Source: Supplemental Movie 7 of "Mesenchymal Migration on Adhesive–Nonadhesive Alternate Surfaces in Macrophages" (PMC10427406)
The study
The authors put primary peritoneal macrophages on glass patterned with alternating adhesive regions (fibronectin, FN) and nonadhesive regions (pLL-PEG, a protein-repelling coating), film them, and test how actin structures and actomyosin regulators affect their behaviour there.

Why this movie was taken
It is a knockdown test. Mouse macrophages were transfected for 12 h with control RNA (left panel, "Ctrl RNA") or siRNA against WASP (right panel, "WASP siRNA"), a protein required to form podosomes, which are actin-rich adhesion structures. Cells are unlabelled, in grey transmitted light that looks like DIC. The red horizontal stripes are most likely dye-labelled FN and the grey gaps PEG; the colour is not explained for this movie. By the scale bars, stripes are about 20 µm wide and gaps about 40 µm. The printed clock runs from 0 to 180 min; the frame interval is not stated. Scale bars 20 µm. The text cites this as part SII of the movie; whether the file has another part is unclear.

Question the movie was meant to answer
Does WASP knockdown change how macrophages move and spread on the striped substrate, compared with control RNA?

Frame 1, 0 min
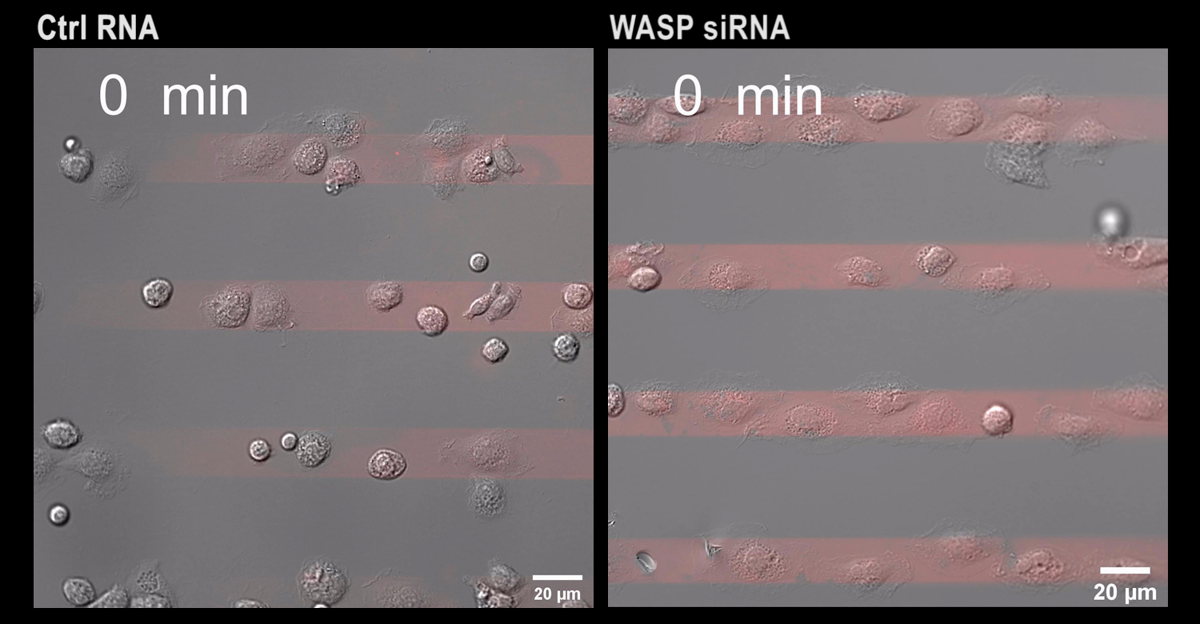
These are peritoneal macrophages choosing between fibronectin, which their integrins can grip, and PEG, which resists protein adsorption and so offers integrins little to bind. A macrophage spreads by pushing out thin, actin-driven lamellae and anchoring them through adhesions, including podosomes, whose actin cores are built by Arp2/3 under WASP's control. The test is whether losing WASP, and presumably podosomes, changes how cells move and spread across this boundary; podosomes themselves cannot be resolved here, and the extent of knockdown is not shown.

At time zero the cells have had 12 h of transfection, so differences may already exist. Control macrophages are mixed: some are flattened with thin, ruffled margins, while others are round and refractile, so weakly attached or possibly dying. Several already reach past a stripe edge, such as the flattened cell on the upper stripe with a lamella about 11 µm over PEG, and one compact cell just below the third stripe has its body on PEG. At the far left the stripe label fades, so which surface those cells occupy is uncertain.

WASP-siRNA macrophages are mostly flattened with their bodies on fibronectin, but many already hold thin lamellae 8 to 10 µm over PEG, much like controls, and one large cell beneath the upper stripe sits mostly on PEG. A single frame cannot separate impaired crossing from different seeding or coating; movement will be more informative.

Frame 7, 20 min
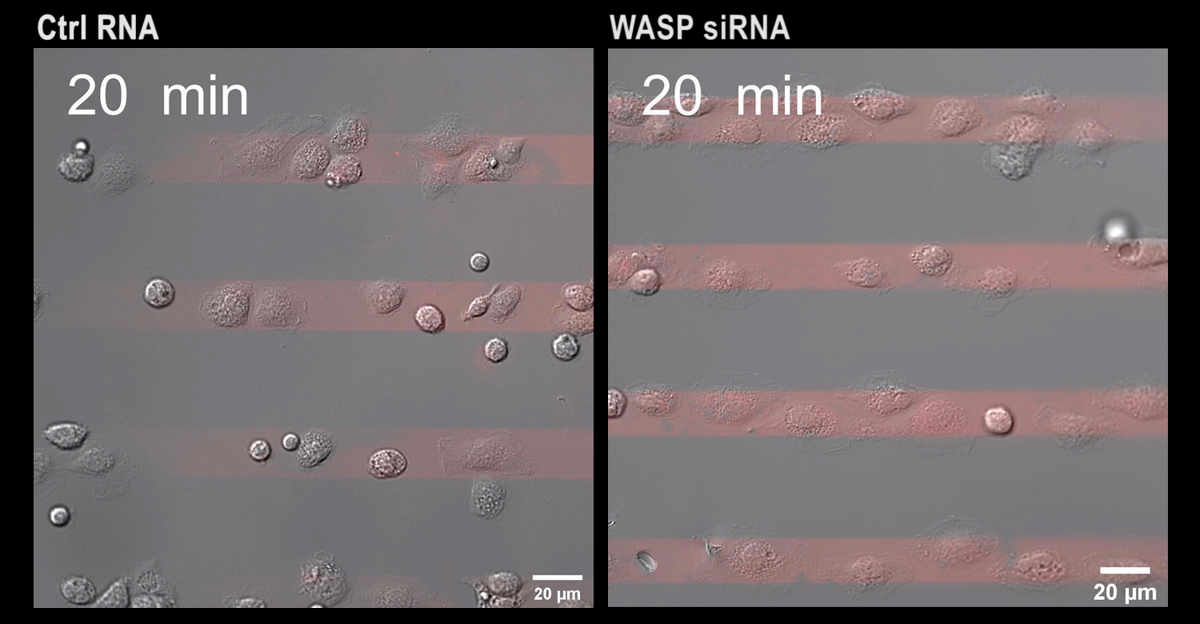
Both populations are remodelling their thin margins while most cell bodies barely travel, so 20 min tests protrusion and retraction more than migration. Among control macrophages, the right-hand member of the pair on the second stripe loses a thin process trailing onto PEG and broadens a lamella along fibronectin. On the third stripe, a flattened cell spreads into a polygon whose edges roughly follow the stripe, as expected if protrusions persist best where integrins find ligand. The lamella above the upper stripe nevertheless stays over PEG. Most round control cells remain round, so they are not simply late spreaders on this timescale.

In the WASP-siRNA field, the large cell on PEG draws in its lower margin and becomes more compact beside the stripe, probably because actomyosin contraction outweighs its weak anchorage. Other knockdown cells keep thin lamellae past stripe edges, with their bodies on fibronectin. Protrusion clearly persists, though residual WASP or its relatives such as WAVE, which also activate Arp2/3 (PMC3037472), could drive it.

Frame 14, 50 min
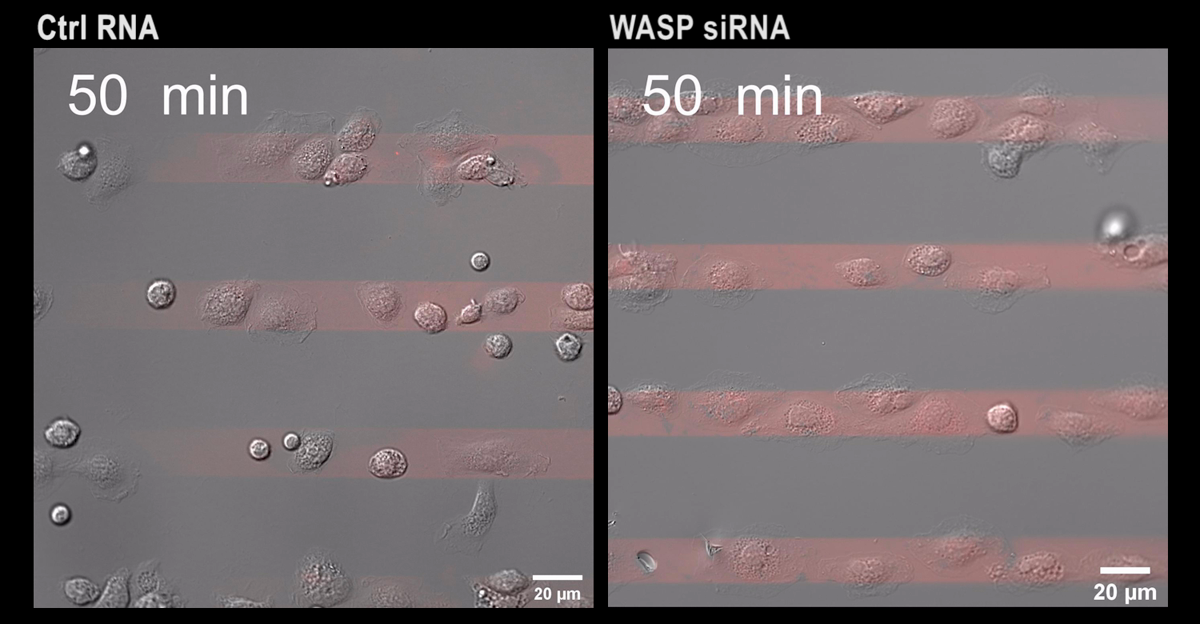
Control macrophages are now testing PEG with broader protrusions. The right-hand cell of the pair on the second stripe pushes a lamella past the lower fibronectin edge by 40 min and still holds it at 50 min, so its earlier retreat from PEG was not a lasting choice. The cell below the third stripe polarises: from 30 min it pushes ruffling protrusions away from its stripe, and by 50 min a broad lamella fans out over PEG in front while a narrowing rear still points to fibronectin. Its body has followed by roughly 8 µm, so actin assembly at the new front probably leads and actomyosin tension stretches the rear.

WASP-siRNA macrophages can still spread, and onto PEG: a round cell at the left of the second stripe flattens between 20 and 30 min, and by 50 min its margin reaches about 9 µm past the edge, with part of its granular body there too. A cell at the right of the upper stripe keeps reshaping a lamella it already held beyond the lower edge. Meanwhile, the large cell on PEG below that stripe compacts further while sliding about 6 µm along the edge. Reduced WASP therefore does not abolish spreading or edge probing; any defect may lie in stabilising contact with PEG, but these few cells cannot establish that.

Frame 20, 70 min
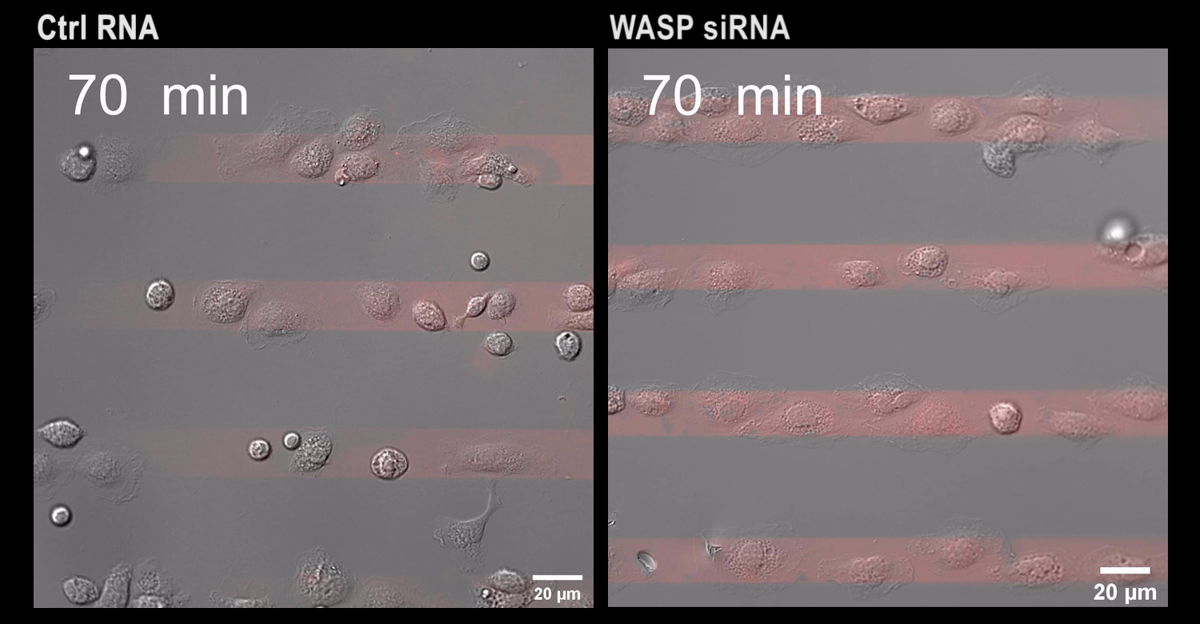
Control macrophages now show real travel over PEG. The cell below the third stripe gathers its body farther from fibronectin by 60 min, then fans out again, so that by 70 min its body lies about 23 µm past the edge and its thin front comes within about 2 µm of the next stripe, trailing a thin tail back to the first. Actin assembly probably drives the front while the rear adhesion is slow to release. Spreading this broadly implies some traction on PEG, through podosomes, other contacts or protein the cell deposited. The right-hand cell of the second-stripe pair keeps its lamella on PEG. In the flattened cell of the upper-stripe cluster, granular cytoplasm begins moving into the lamella over PEG, while its margin along fibronectin stays put. One rounded cell at the far left elongates, so not all round cells are inert.

WASP-siRNA macrophages keep remodelling margins, but no body moves out into a gap, although the newly flattened cell on the second stripe keeps part of its body over PEG. The upper-right cell narrows its PEG lamella and draws it back by a few micrometres, and the large cell there stays compact as it slides along its stripe edge. This could reflect poor stabilisation on PEG, though the contrast rests largely on one control cell.

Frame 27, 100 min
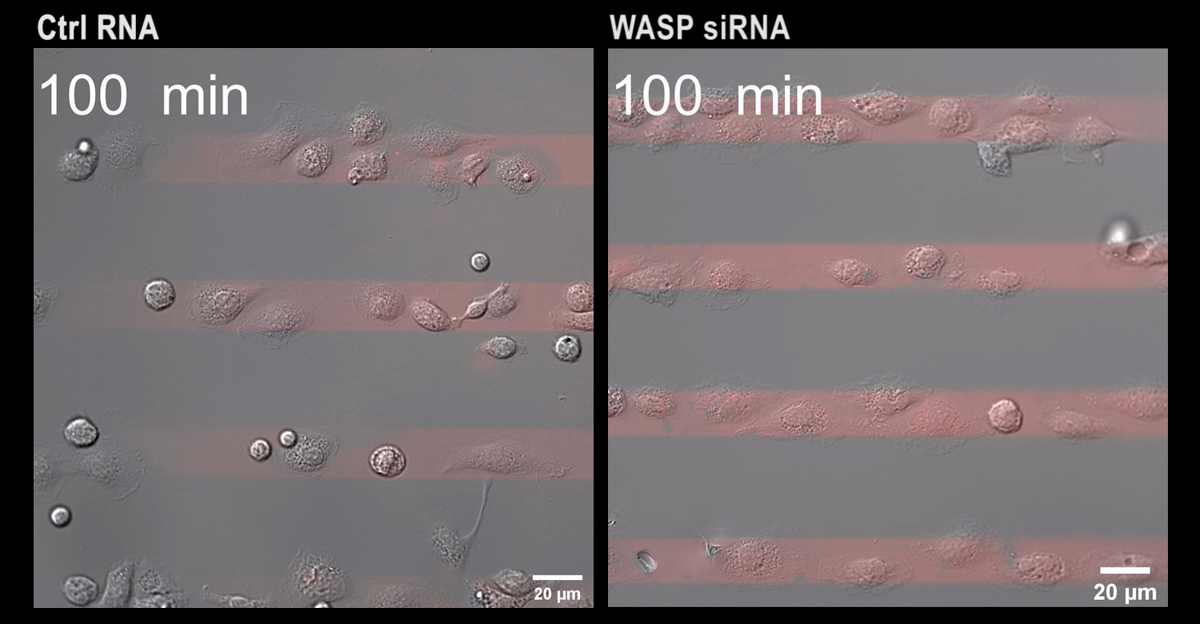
One control macrophage now reaches right across a gap without leaving home. The cell below the third stripe moves its body into its spread front by 80 min, and at 90 min, with the body about 30 µm out, its leading margin touches the edge of the next stripe while a long thin tail still ends on the original one. It also puts out a lobe sideways, and by 100 min it is compact again, shifted sideways. Protrusion and traction thus suffice to span 40 µm of PEG, but the unreleased rear probably limits travel. The right-hand cell of the second-stripe pair withdraws most of its PEG lamella by 80 min, so that contact was temporary. Movement along fibronectin continues: at the right of the upper stripe, overlapping cells draw apart, briefly joined by a thin strand, and one spreads farther along the stripe. The rounded far-left cell that elongated by 70 min rounds up again.

WASP-siRNA macrophages keep probing: the upper-right cell loses nearly all its PEG lamella at 90 min, then pushes a new one out by 100 min while keeping a tapered end along the edge. Still no body crosses a gap, but control retractions show that transient PEG contact alone is not a WASP-specific defect.

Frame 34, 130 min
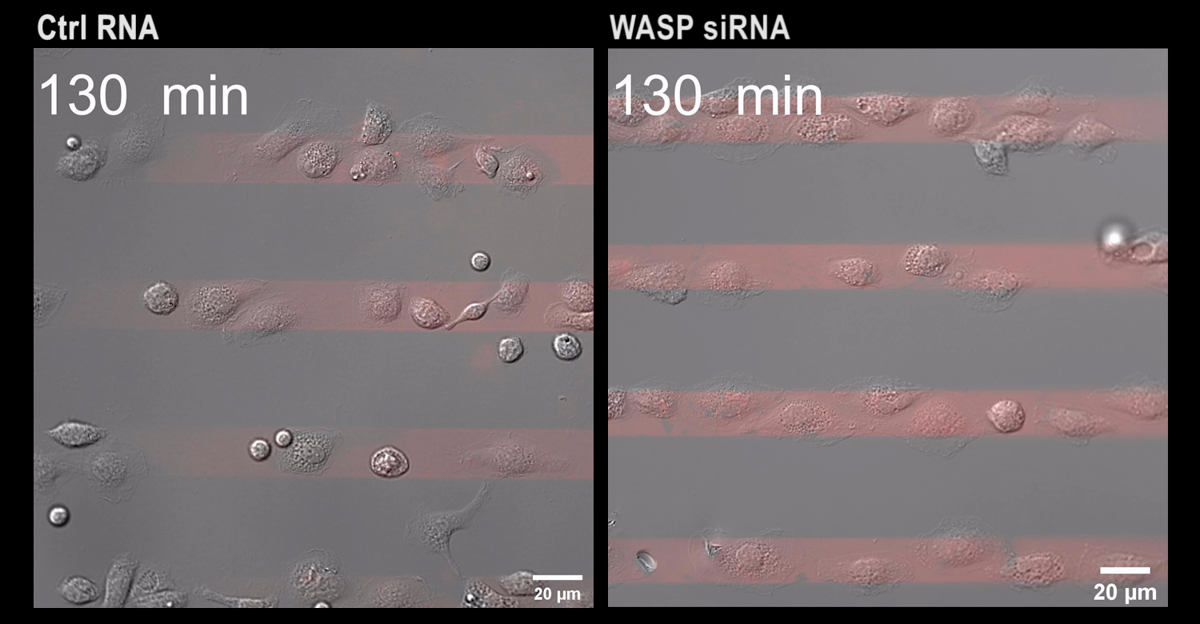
One control macrophage is caught between two stripes. At 110 min the cell below the third stripe draws its body about 5 µm back from the next stripe, and the part left behind tapers into a thin process that still ends at that stripe's edge at 130 min; it is a retained contact rather than a new outgrowth. Its tail toward the original stripe, thin until 120 min, thickens into a broad process by 130 min. Actomyosin pulling on two opposed attachments probably puts the cell in this tug-of-war. A smaller control cell beneath the second stripe shows how weak the hold on PEG is: spindle-shaped with one end on a faint label patch at 120 min, it loses that end by 130 min, rounds up and shifts about 6 µm away. Elsewhere, the right-hand cell of the second-stripe pair pushes a lamella over PEG again, a round cell at that stripe's right end spreads, and the rounded far-left cell on the third stripe elongates again.

WASP-siRNA macrophages remain active. The left cell on the second stripe keeps a thick, ruffled margin past fibronectin, and the upper-right cell replaces one small PEG lamella with another while its tapered end stays along the edge. Probing thus persists, but no knockdown body spans a gap.

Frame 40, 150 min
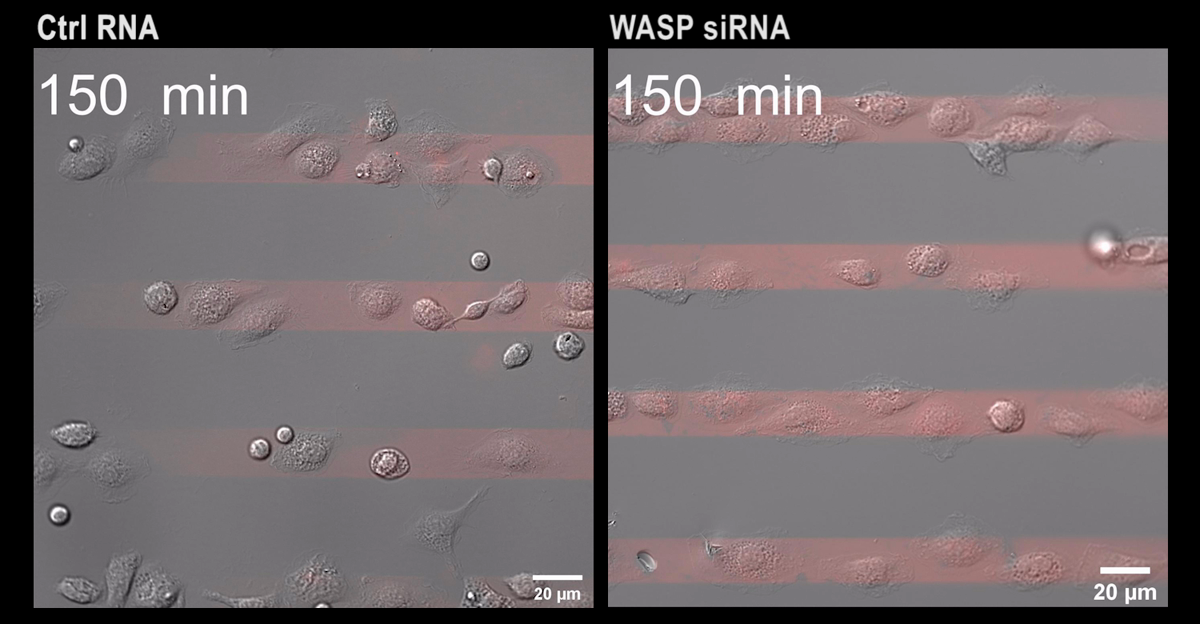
The control tug-of-war is being lost at the original stripe. The cell below the third stripe keeps its process toward the next stripe, whose tip reaches that stripe's edge at 140 and 150 min beside a resident cell, while the opposite process thins and its tip draws back until it ends about 3 µm short of the original fibronectin at 150 min. The rear therefore seems to be releasing at last, though fine filaments may still connect. The body hardly shifts, so tension from the far contact is not yet pulling it across, or some hold on PEG beneath the body resists. On the upper stripe, the cell at the upper margin of the cluster now carries most of its body onto PEG, and a small cell near the right rounds up by 150 min. The far-left cell on the third stripe shortens again.

WASP-siRNA macrophages also engage PEG. The right-hand cell on the second stripe narrows its lamella as granular cytoplasm moves into it, slightly past the fibronectin edge. The large cell below the upper stripe draws out a corner along that edge, probably gripping fibronectin, while its body stays on PEG. Knockdown cells can therefore bring cytoplasm as well as thin margins onto PEG, weakening a simple failure-to-enter explanation, though none moves out across a gap.

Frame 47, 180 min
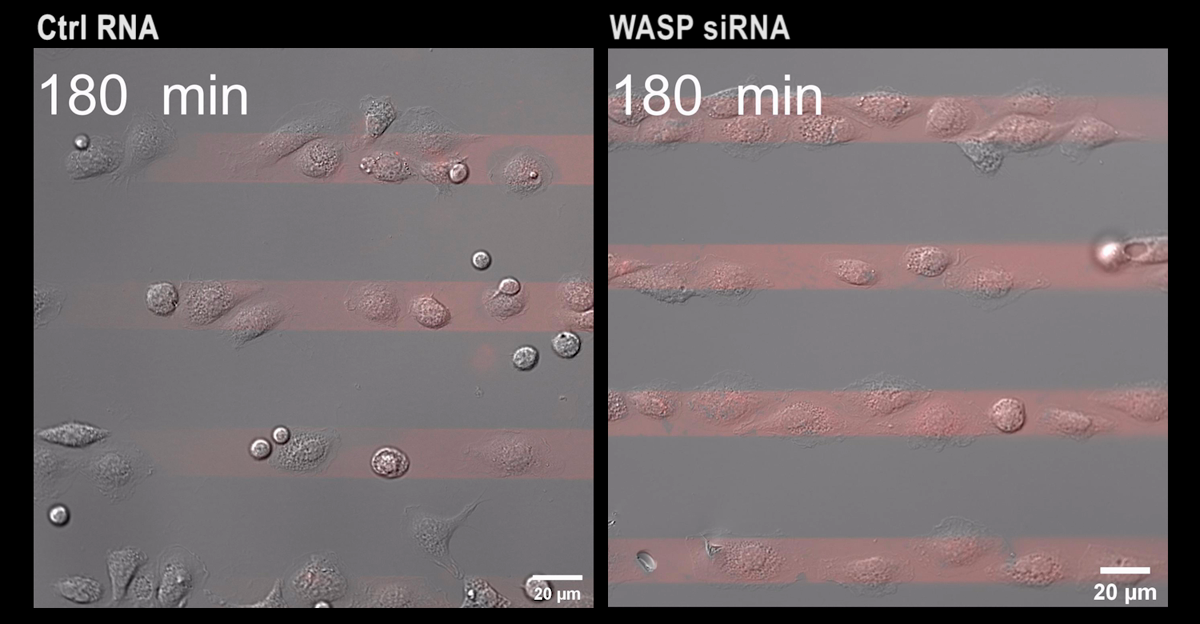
Control macrophages end the movie still exploring PEG, and no body has completed a crossing. The cell below the third stripe ends held toward the next stripe: its process there splits into two strands reaching that stripe's edge, while the one toward its original stripe thins and falls at least 4 µm short of it. Its body nevertheless stays in mid-gap. On the upper stripe, the cell at the upper margin of the cluster ends centred about 8 µm out on PEG. The right-hand cell of the second-stripe pair withdraws most of its PEG lamella by 180 min. Two small control cells move fast: one shifts about 14 µm along the upper stripe, while a spindle on the second stripe drops its rear process by 170 min and rounds up beside its neighbour. Their size and speed suggest they could be other peritoneal leukocytes, and rounding evidently need not mean inactivity.

WASP-siRNA macrophages keep remodelling margins. The large cell below the upper stripe rounds somewhat and has slid about 14 µm along the edge since the start without moving deeper into the gap. The third-stripe lamella over PEG retracts. The movie supports less displacement into gaps after knockdown, with spreading preserved, but few cells and unequal starting populations leave podosome loss unproven as the cause.

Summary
Macrophages push out actin-driven lamellae, stabilise them where integrins find ligand, and use actomyosin to pull the body toward whatever holds. Fibronectin favours holding, while PEG makes contacts short-lived. In both conditions margins kept probing past stripe edges and retracting for 180 min, while most bodies stayed near their stripe. The clearest exception was one control macrophage below the third stripe. Its body was already past the edge at 0 min, so the movie does not show it leaving fibronectin. It fanned out a front at 50 and 70 min, and by 90 its margin touched the next stripe, 40 µm away, while its tail still ended on the first. From 110 it was drawn between two opposed processes. By 150 the one toward the original stripe had pulled back short of it, while the one to the next stripe persisted to 180. Its body ended about 25 µm from its start, still mid-gap. A second control cell shifted from the upper stripe's edge to about 8 µm out on PEG. WASP-siRNA macrophages flattened and probed, one spreading about 9 µm over PEG by 50 min, but none moved its body far into a gap; the large cell on PEG compacted and slid about 14 µm along its stripe edge.

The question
The movie answers partly. WASP knockdown did not abolish spreading: a round cell flattened by 30 min, and lamellae overlapped PEG throughout. Movement into gaps looks reduced, shown by comparing 0, 90, 130 and 180 min, when a control cell spans a gap and no knockdown body ranges out. In dendritic cells lacking WASP, protrusions form but collapse quickly (PMC3037472), which would fit. That contrast rests mainly on one cell, and no body completes a crossing in either condition. The control field also began with more round cells, more cells in gaps and a fading stripe label, while knockdown stripes were more crowded. Knockdown level and podosomes are not shown, so reduced gap exploration is suggested, while podosome loss as its cause remains untested.

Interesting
The control cell in the gap reached the next stripe at 90 min and let go of the first by about 150, yet its body did not follow. In the study's first supplemental movie, an untreated macrophage reached the next stripe, pulled its body over and then released its rear. Here the landing site is partly occupied by a neighbour and its label is patchy, or hold on PEG beneath the body may resist. I am fairly sure of the behaviour, unsure of the cause. Imaging F-actin and vinculin live, with traction measurements, would test this.

The large WASP-siRNA cell slid along its stripe edge on PEG for 180 min despite neighbouring fibronectin. Neighbours may block it, or this cell may have escaped knockdown, or repositioning may be impaired. Confidence is low with one cell. Single-cell WASP staining after tracking, plus rescue, would help.

The far-left control cell on the third stripe elongated by 70 min, rounded by 100 and was elongated again at 130 and 180. The shape change is clear; cycling contractility or weak adhesion could explain it. Viability dye, macrophage markers and mild ROCK inhibition would distinguish these.

